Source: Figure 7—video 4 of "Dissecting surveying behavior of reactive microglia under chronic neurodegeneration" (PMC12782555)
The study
The authors film acute slices of cerebral cortex from prion-infected mice to ask how microglia and other myeloid cells behave and interact with neurons during chronic neurodegeneration.

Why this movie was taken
It belongs to the calcium imaging set. The slice (20 µm thick) is from a Cx3cr1/EGFP mouse infected with the SSLOW prion strain. The movie caption gives the advanced disease stage; the parent figure legend says early clinical. EGFP (green) labels myeloid cells, including microglia. Hoechst (blue) stains nuclei; the caption refers to neuronal nuclei, but the dye is not neuron-specific. Calbryte-590 (red by inference, yellow/orange over green) reports intracellular calcium. Single panel; dashed ovals mark places the authors chose to highlight. Images were taken every 5 min for 3 h with a 10X objective. Scale bar 20 µm. The file appears to be a screen recording with repeated frames; the player clock at the bottom is playback time, not experimental time.

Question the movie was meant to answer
How do the green cells in the ovals behave over time relative to nearby cells, and is there calcium signal in them, where and when?

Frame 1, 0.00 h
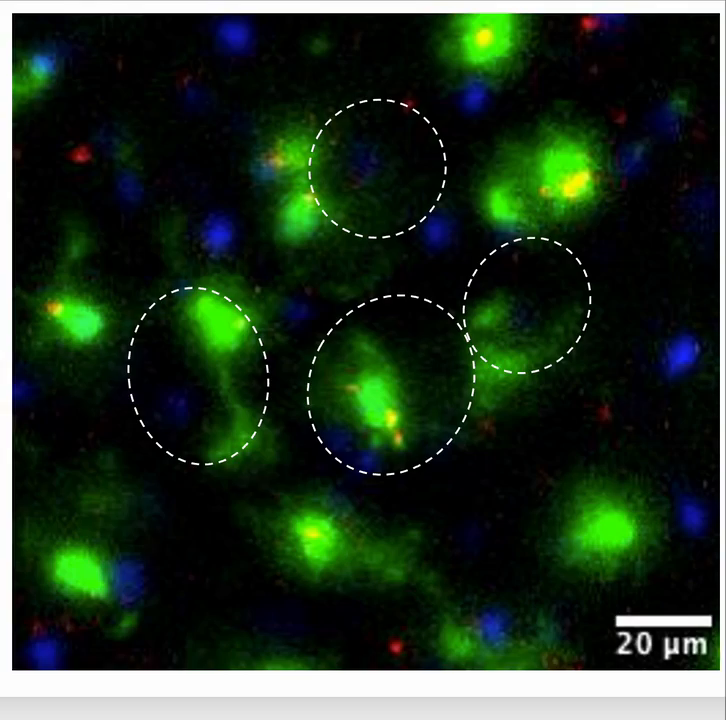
This is living cortex late in prion disease, where microglia, the brain's resident phagocytes, share the tissue with stressed neurons. In healthy cortex, a microglial soma stays largely in place while branched, motile processes sample nearby synapses and cell bodies. Chronic neurodegeneration makes these cells reactive, and the experiment asks whether they now move their whole bodies, how they engage neighbouring cells, and whether intracellular calcium changes as they do. EGFP from the Cx3cr1 locus reports myeloid cells, so an infiltrating macrophage would look the same as a microglial cell. Hoechst marks any nucleus, so a neuronal identity is only probable.

At the start the myeloid cells already look reactive, with thick, rounded or elongated bodies and few visible branches, though a 10X objective would miss fine processes. In the left oval, a cell extends a thin stalk to a fainter EGFP-positive swelling, passing a dim nucleus. The central cell lies against nuclei, and in the right oval, faint EGFP curves beside another nucleus, perhaps partly wrapping it. The upper oval holds a dim nucleus with myeloid cells at its edge.

Bright Calbryte signal forms small spots in some myeloid cells, including one end of the central cell, but similar spots also lie outside any EGFP, one of them some 20 µm from the lower cell. These could be local calcium, dye trapped in organelles or autofluorescent lysosomal material, and not all belong to myeloid cells; only their change over time can help separate these.

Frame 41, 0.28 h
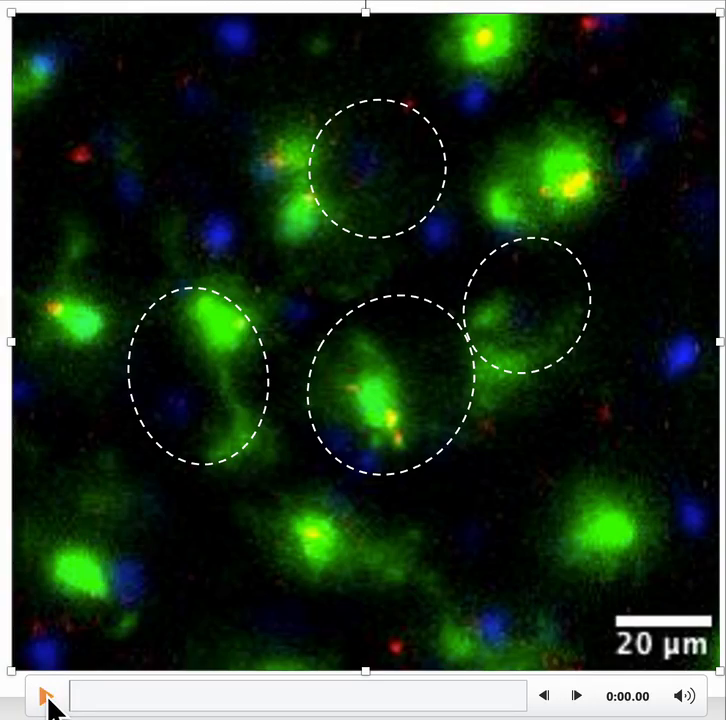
The myeloid cells, nuclei and Calbryte spots are the same as before, and this stillness tells us nothing about the biology. The recording is still holding its first image, with playback at zero, so the labelled 0.28 h is probably not elapsed time in the slice. The unchanged stalk in the left oval, the curved EGFP-positive cell beside the right-hand nucleus and the Calbryte spots at one end of the central cell therefore cannot be read as stable contacts or sustained calcium.

The open questions stand: whether these reactive cells move their bodies or only reshape their processes, and whether the Calbryte spots fluctuate, as calcium signals might, or stay fixed, as trapped dye or lysosomal autofluorescence might. Even once the cells are followed through time, sampling every 5 min would miss calcium transients lasting seconds to tens of seconds, so only slow or repeatedly caught changes would show.

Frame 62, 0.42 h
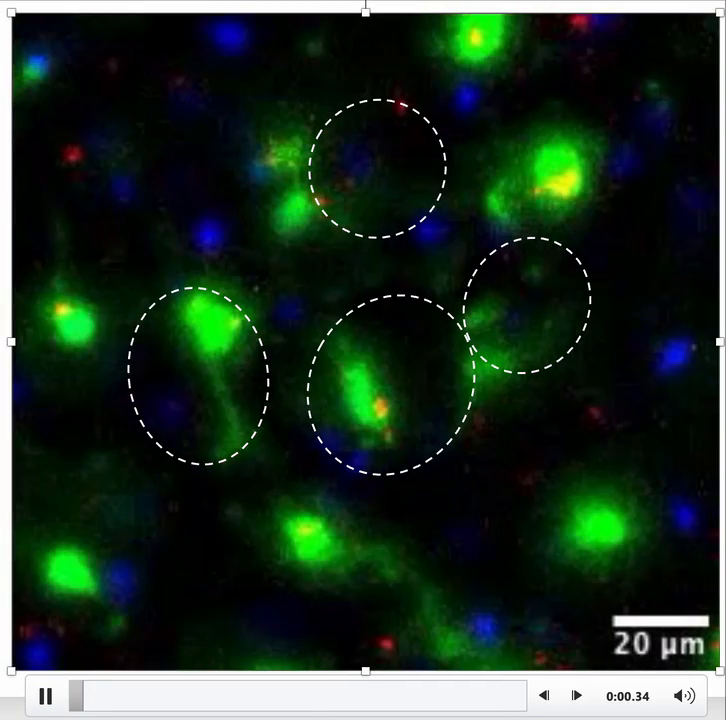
The reactive myeloid cells are reshaping while their bodies stay almost in place. Playback has begun, and its progress suggests about one 5 min step has passed. All nuclei shifted together by about 2 µm, so that part is slice drift. Beyond it, the central cell becomes slimmer and its body shifts perhaps 2 µm further, away from the nuclei at its lower end, probably through cytoskeletal remodelling. In the left oval the stalk persists but its terminal swelling has thinned. The lower cell's faint process now reads as a longer trail toward a neighbouring nucleus. Focus or compression could exaggerate these changes in dim EGFP.

In the central cell, the main Calbryte spot is broader and brighter relative to EGFP, while the small spot at its side has gone. Local calcium could have changed, but dye-filled or autofluorescent organelles moving within the cell would look similar. One step cannot separate them, and no cell shows a whole-body calcium rise.

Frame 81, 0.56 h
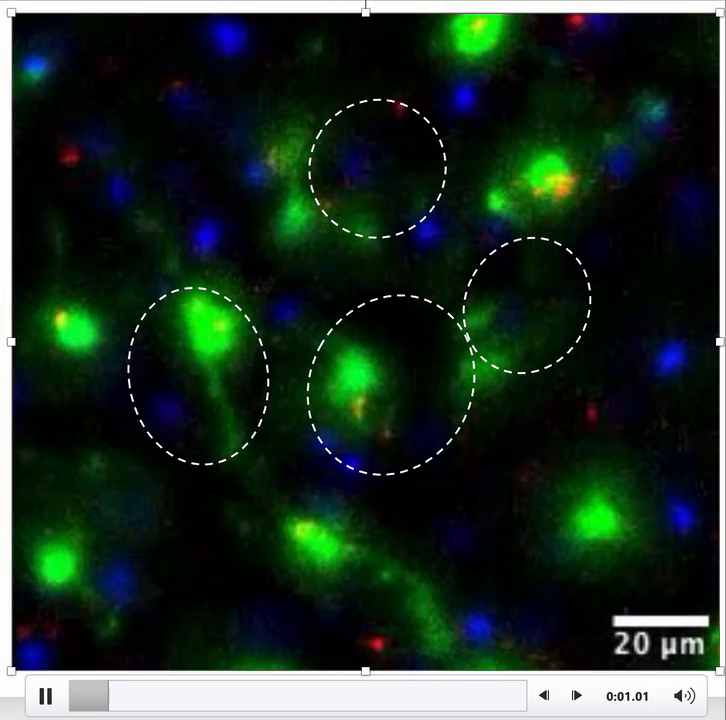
The central reactive myeloid cell is now shifting its body, not just its outline. Over two imaging steps (about 10 min), it rounds up from a spindle and its bulk moves roughly 4 µm relative to nearby nuclei, away from those at its lower end. Front-end protrusion with rear contraction could do this, although tilting in depth could mimic it.

Its main Calbryte spot travels too, ending in a narrow tail at the end the bulk has left. A smaller spot farther along that end stays put and fades as EGFP withdraws from it. Together the spots lose more than half their brightness, so the signal is not constant, but a punctate signal that travels with the cell suits dye-loaded or autofluorescent organelles slipping out of focus at least as well as falling local calcium.

The lower cell's body lengthens toward its long process, while its Calbryte spot stays at the opposite end. In the left oval, the stalk persists but its terminal swelling has almost faded, so that contact is probably retracting or leaving focus. Faint EGFP appears beneath the upper oval's nucleus, perhaps a new process. The right-hand contact barely changes.

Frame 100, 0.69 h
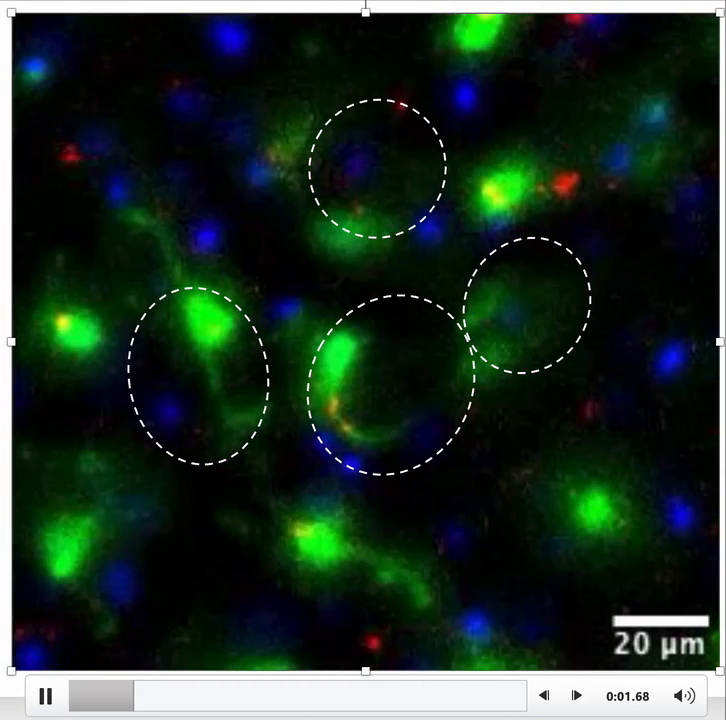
Several reactive myeloid cells now change place by extending a process and then moving the body into it, probably by actin-driven protrusion and actomyosin contraction. Over about 10 min, the cell beside the upper oval first reaches beneath the dim nucleus, then shifts its bulk there, about 11 µm. The cell to the right of that oval stretches into its leading swelling, then compacts about 9 µm away. The large Calbryte patch it had covered stays behind, outside the EGFP; the patch has kept its place since the start, so it more likely belongs to overlapping material than to this cell, whose own smaller spot marks the leading end.

The central cell flattens along a dark, round space, possibly an unlabelled neuronal soma or a vessel, and sends a thin arc toward a dim nucleus. Calbryte puncta line the arc's base, recovering some brightness but still without a whole-cell rise.

In the left oval, the stalk branches rather than retracting, and an opposite process appears.

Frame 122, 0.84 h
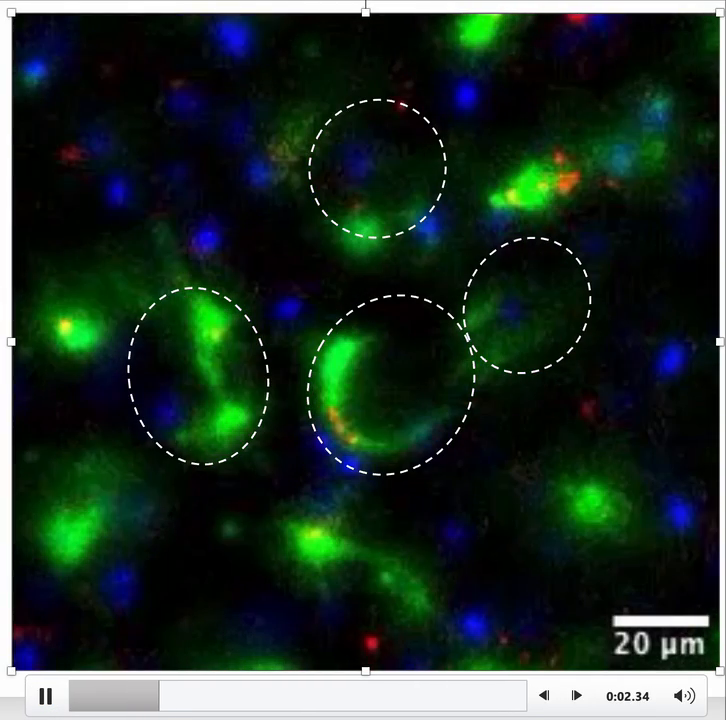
The left-oval cell is now moving its contents down the stalk. Within about 5 min a swelling forms where the stalk had branched, roughly 20 µm from the body. Over the next step the stalk thickens as the body narrows and the opposite process retracts or leaves focus. This suggests cytoplasm flowing into an anchored leading process, which also sends a short arm toward the dim nucleus. A small Calbryte spot stays in the original body.

The central cell wraps further around the dark space, its arc reaching a nucleus that was visible there before and now looks stretched along the same curve. In prion disease microglia are known to partly envelop neurons [PMC11601909], but a flattened rim nucleus would also fit a vessel wall. Calbryte puncta stay strung along the arc's base and brighten about 1.5-fold as the arc lengthens. This suits organelles gathering in focus or sustained local calcium better than a propagating wave.

The cell right of the upper oval stretches back until it touches the large Calbryte patch. The patch itself does not move, which is what overlapping material would do.

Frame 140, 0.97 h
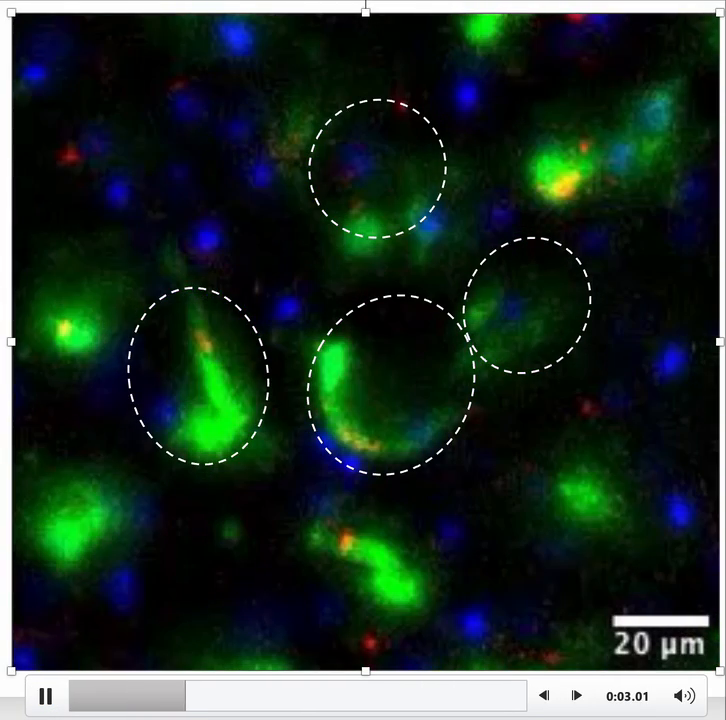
Two reactive myeloid cells complete body translocations in about 10 min. In the left oval, the narrow neck fills first; then the old body empties into a thin tail, leaving the bulk about 23 µm along, against the dim nucleus. The lower cell drains into its long process and compacts about 18 µm away. Rear actomyosin contraction probably drives this transfer, though whether the cells' own nuclei moved is not visible.

The left cell's Calbryte spot barely moves as the bulk leaves, ending in the tail, where it roughly doubles in brightness; the lower cell's follows but lags. Calcium rising toward the rear is known in other migrating cells [PMC7593626], but lagging lysosomes or trapped dye spread into a thin, in-focus tail would look the same.

The central cell differs: its body holds position while Calbryte puncta advance about 5 µm along the arc, favouring organelle transport. The cell right of the upper oval withdraws its front and moves back over the large Calbryte patch, which has not moved; the cell comes and goes across it, so the patch probably lies outside this cell.

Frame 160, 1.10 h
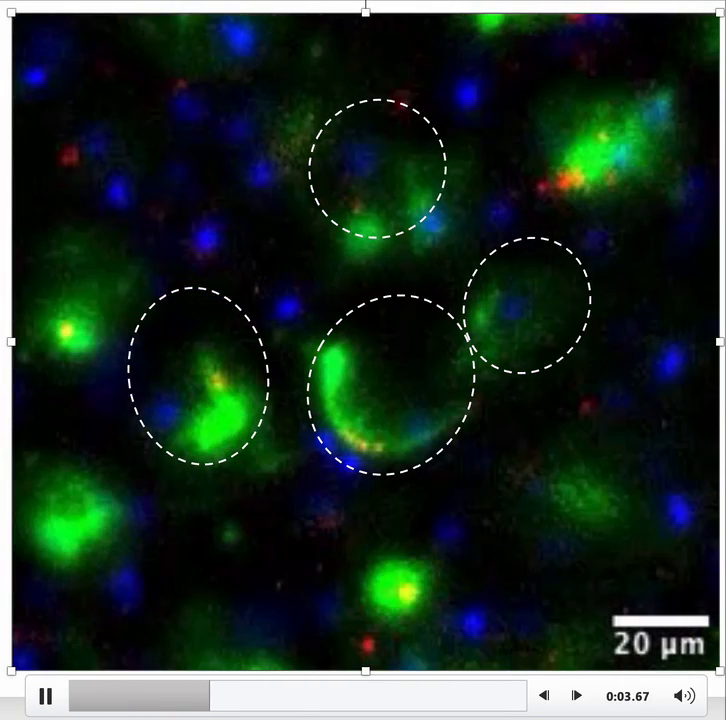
The two translocating myeloid cells now pull in their rears, finishing a cycle of reaching, transferring the body and retracting, probably through actomyosin contraction. The lower cell shortens to a comma within about 5 min, then rounds up; its Calbryte spot travels roughly 17 µm and ends inside the body. The left-oval cell compacts first, then its tail shortens, bringing its spot about 9 µm closer. Spots that catch up as tails retract look more like carried organelles than a persistent rear calcium signal, though calcium could also have relocalised.

The cell right of the upper oval shifts its EGFP bulk about 10 µm toward two nuclei and merges with faint EGFP already there, so this is either another reversal or a second cell coming into focus. The large Calbryte patch stays where it was and is uncovered again, while a small spot inside the EGFP moves about 5 µm with the bulk. Such shuttling would fit local surveying rather than directed migration.

The central cell keeps its arc around the dark space, with puncta nearly stationary, so this contact outlasts its neighbours' moves. The myeloid cell below the right oval fades, probably moving out of focus.

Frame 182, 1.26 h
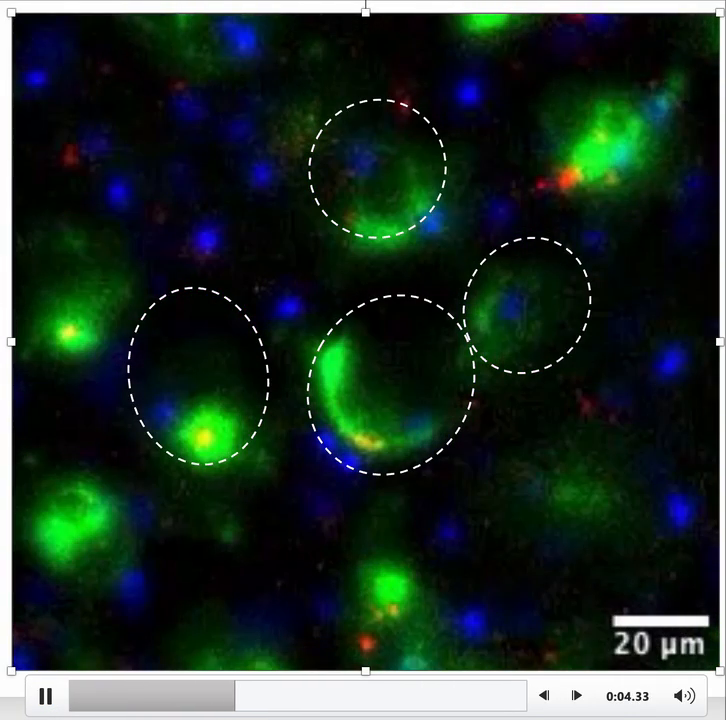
The left-oval cell finishes its move by absorbing its tail. Within about 5 min the tail is gone and its Calbryte spot sits at the body's edge; by the next step the cell is round beside the dim nucleus, with the spot over its middle. The spot travelled about 12 µm and the body only about 4 µm, supporting organelles hauled in with the retracting rear over a fixed rear calcium signal. The spot also brightens more than twofold as the cell rounds up, either because puncta pile up in one place and in focus or because local calcium rises; the rest of the cell stays dark.

The lower cell does the reverse: its internal spot shifts to the edge, then resolves into puncta just outside the main body as that body narrows and faint EGFP spreads above and below. It is probably repolarising after a brief rounded pause. These puncta now point toward a separate Calbryte spot about 7 µm farther on, which has sat there since the start without any cell.

In the upper oval, two EGFP masses join into a crescent beneath the dim nucleus, from one spreading cell or two overlapping ones. The central cell keeps its place but fills its arc more thickly, while its puncta gather into one patch, so that contact is being reinforced. At lower left, a myeloid cell's notch becomes a ring around a dark pocket, perhaps a vacuole or engulfed material.

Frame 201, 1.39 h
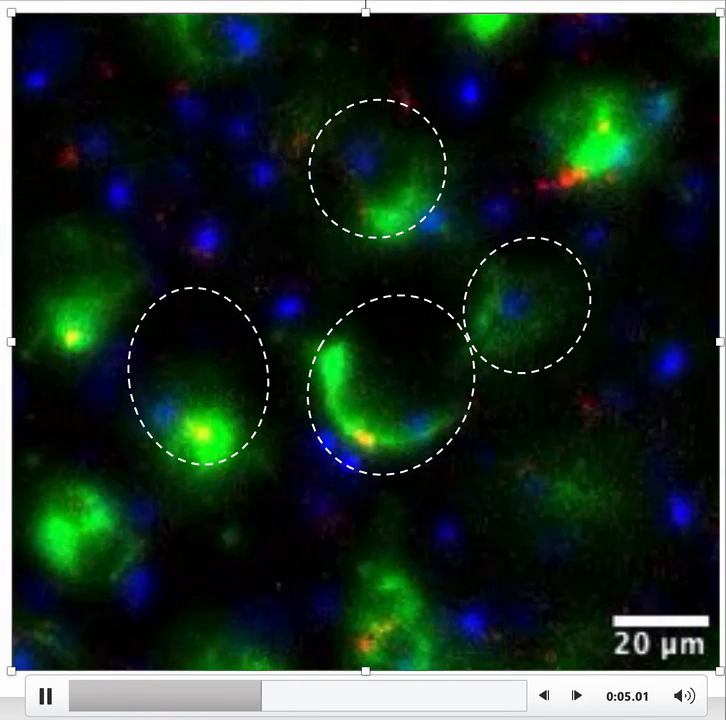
The lower myeloid cell leaves its compact state and spreads: within about 5 min EGFP extends over its Calbryte puncta, and by the next step it forms a broad, dim body with an open pocket beside them. The puncta move only about 3–4 µm, toward the stationary Calbryte spot that was there before the cell arrived. They travel with the spreading cytoplasm, again resembling organelles more than a calcium rise that triggers spreading.

The central cell lengthens its arc around the dark space, its tip advancing perhaps 5–7 µm past the rim nucleus while the thick end stays put. Its Calbryte patch condenses into one bright spot, from clustered organelles or local calcium.

The left-oval cell broadens toward the dim nucleus, and faint EGFP now overlaps it, possibly the start of wrapping. In the upper oval the crescent shortens to a mass at one end, so that engagement eases. The cell at upper right withdraws its arm from a nucleus. At lower left the first pocket remains, and a thin curved arm now closes around a second dark space of roughly 10 µm, next to a nucleus. This looks more like a cell reaching around a neighbour-sized body than a vacuole that has moved.

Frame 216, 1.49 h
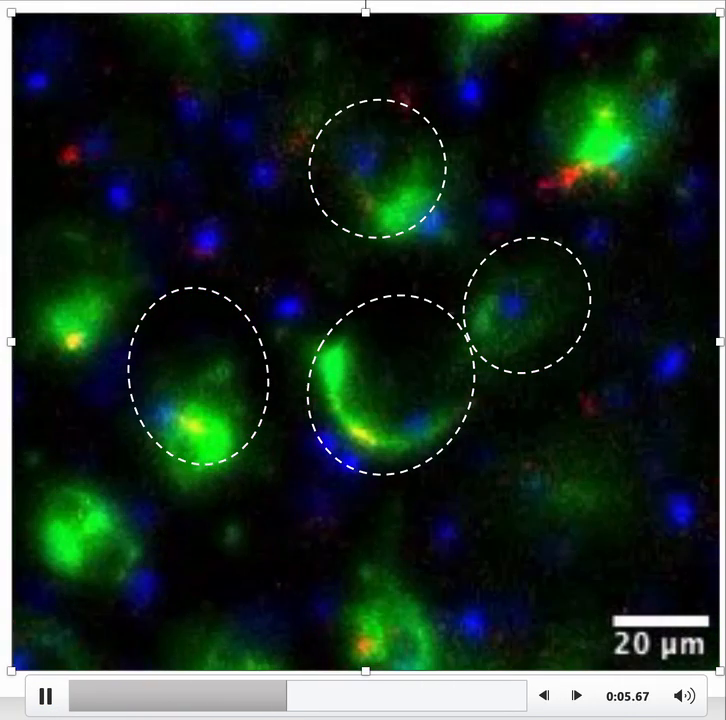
The left-oval myeloid cell is starting to survey again after its pause, feeling outward while its body stays beside the dim nucleus. In the first 5 min step it sends faint EGFP about 14 µm away from the body, and by the next step this ends in a small ring-like tip, probably a thin process with a ruffled or cup-shaped end. EGFP also spreads on the opposite side. Its Calbryte spot stretches and shifts about 2 µm toward the nucleus, consistent with organelles moving as the cell repolarises.

The central cell keeps its arc around the dark space while its condensed Calbryte spot draws out into a streak. Such reversible clustering again favours organelles strung along a thin cell, though local calcium remains possible.

The lower cell regathers: its upper part fades and EGFP concentrates around the stationary Calbryte spot, with which its own puncta have merged. Its spreading was therefore brief, and this shared spot can no longer be read as the cell's own. In the upper oval, the mass shifts 2–3 µm around the dim nucleus, staying against the neighbouring one. No cell shows a whole-body calcium rise.

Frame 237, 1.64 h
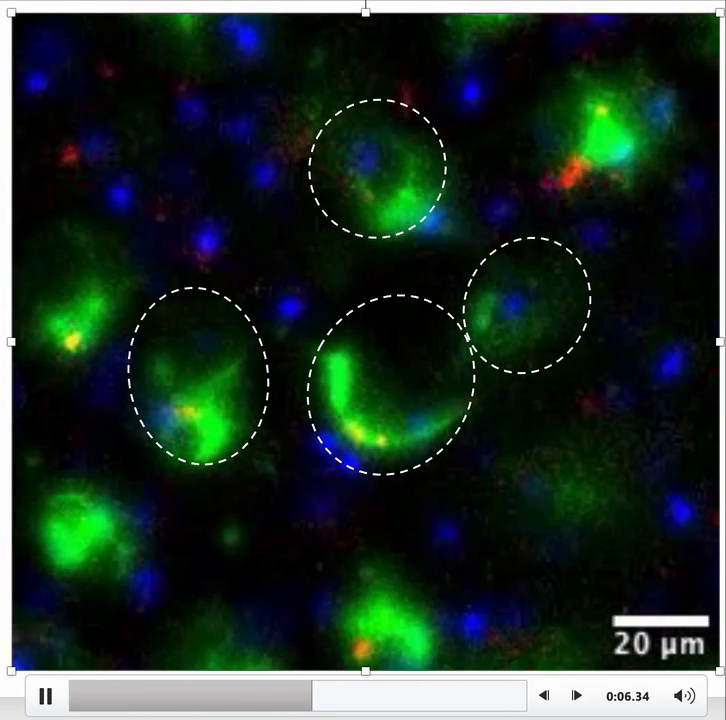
The left-oval myeloid cell is turning its survey into a forked reach. In the first 5 min step its ring-like tip gives way to a straight arm, so the ring was at most a brief ruffle, not a lasting cup. By the next step the arm is clearer and a second, fainter lobe appears on the other side. The body indents beside the dim nucleus and EGFP behind it withdraws, as expected if cytoplasm is feeding both protrusions. The Calbryte spot shifts another 3–4 µm, between body and new lobe, again fitting organelles carried as the cell repolarises.

In the central cell, the Calbryte streak splits into two puncta about 5 µm apart while the arc persists, favouring organelles dispersing within it, though separate local calcium sites remain possible.

The lower cell's EGFP gathers beside the stationary Calbryte spot, then fills its open pocket to form a compact arch, ending its spread. That spot predates the cell's arrival, so its steadiness at the cell's edge says nothing about this cell's calcium; inside the arch no whole-cell rise appears at this sampling.

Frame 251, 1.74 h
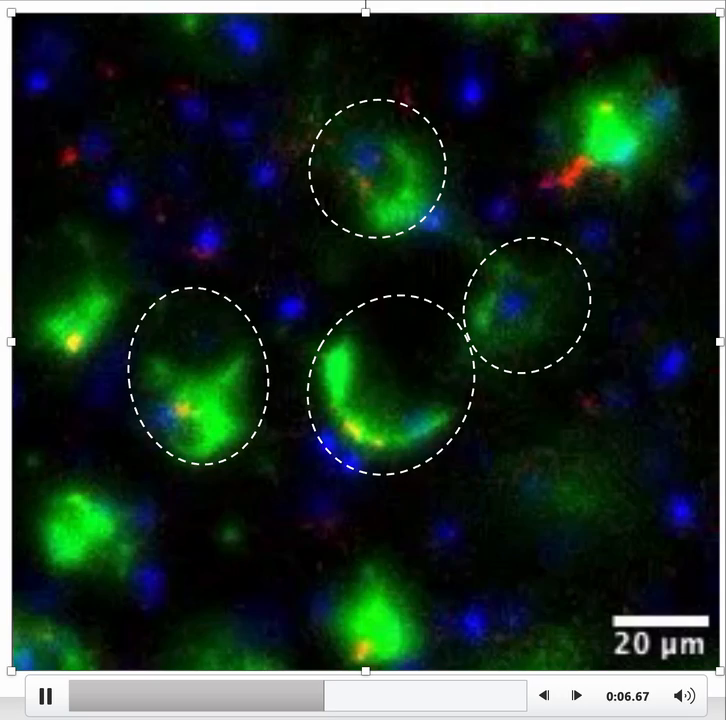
Several reactive myeloid cells are curving around neighbouring nuclei while the lower cell compacts, all within one 5 min step. In the left oval the fork matures: EGFP strengthens in the fainter lobe until both arms are distinct, and the indentation beneath the dim nucleus fills. That nucleus now sits in a pocket between lobe and body, while a fainter one lies between the arms, so the cell may be sampling two neighbours at once. Its Calbryte spot tightens at the nucleus's edge, moving only about 1 µm.

In the upper oval, the EGFP mass spreads up one side of the dim nucleus, so its engagement resumes, and a weak Calbryte punctum between mass and nucleus becomes clearly brighter. In the right oval, faint EGFP extends farther around its nucleus, though focus could contribute.

The lower cell draws its arch into a teardrop, probably by cortical contraction, and its EGFP spreads over the stationary Calbryte spot that lay there before it came. The central cell's arc persists, its far end slightly shorter and thicker.

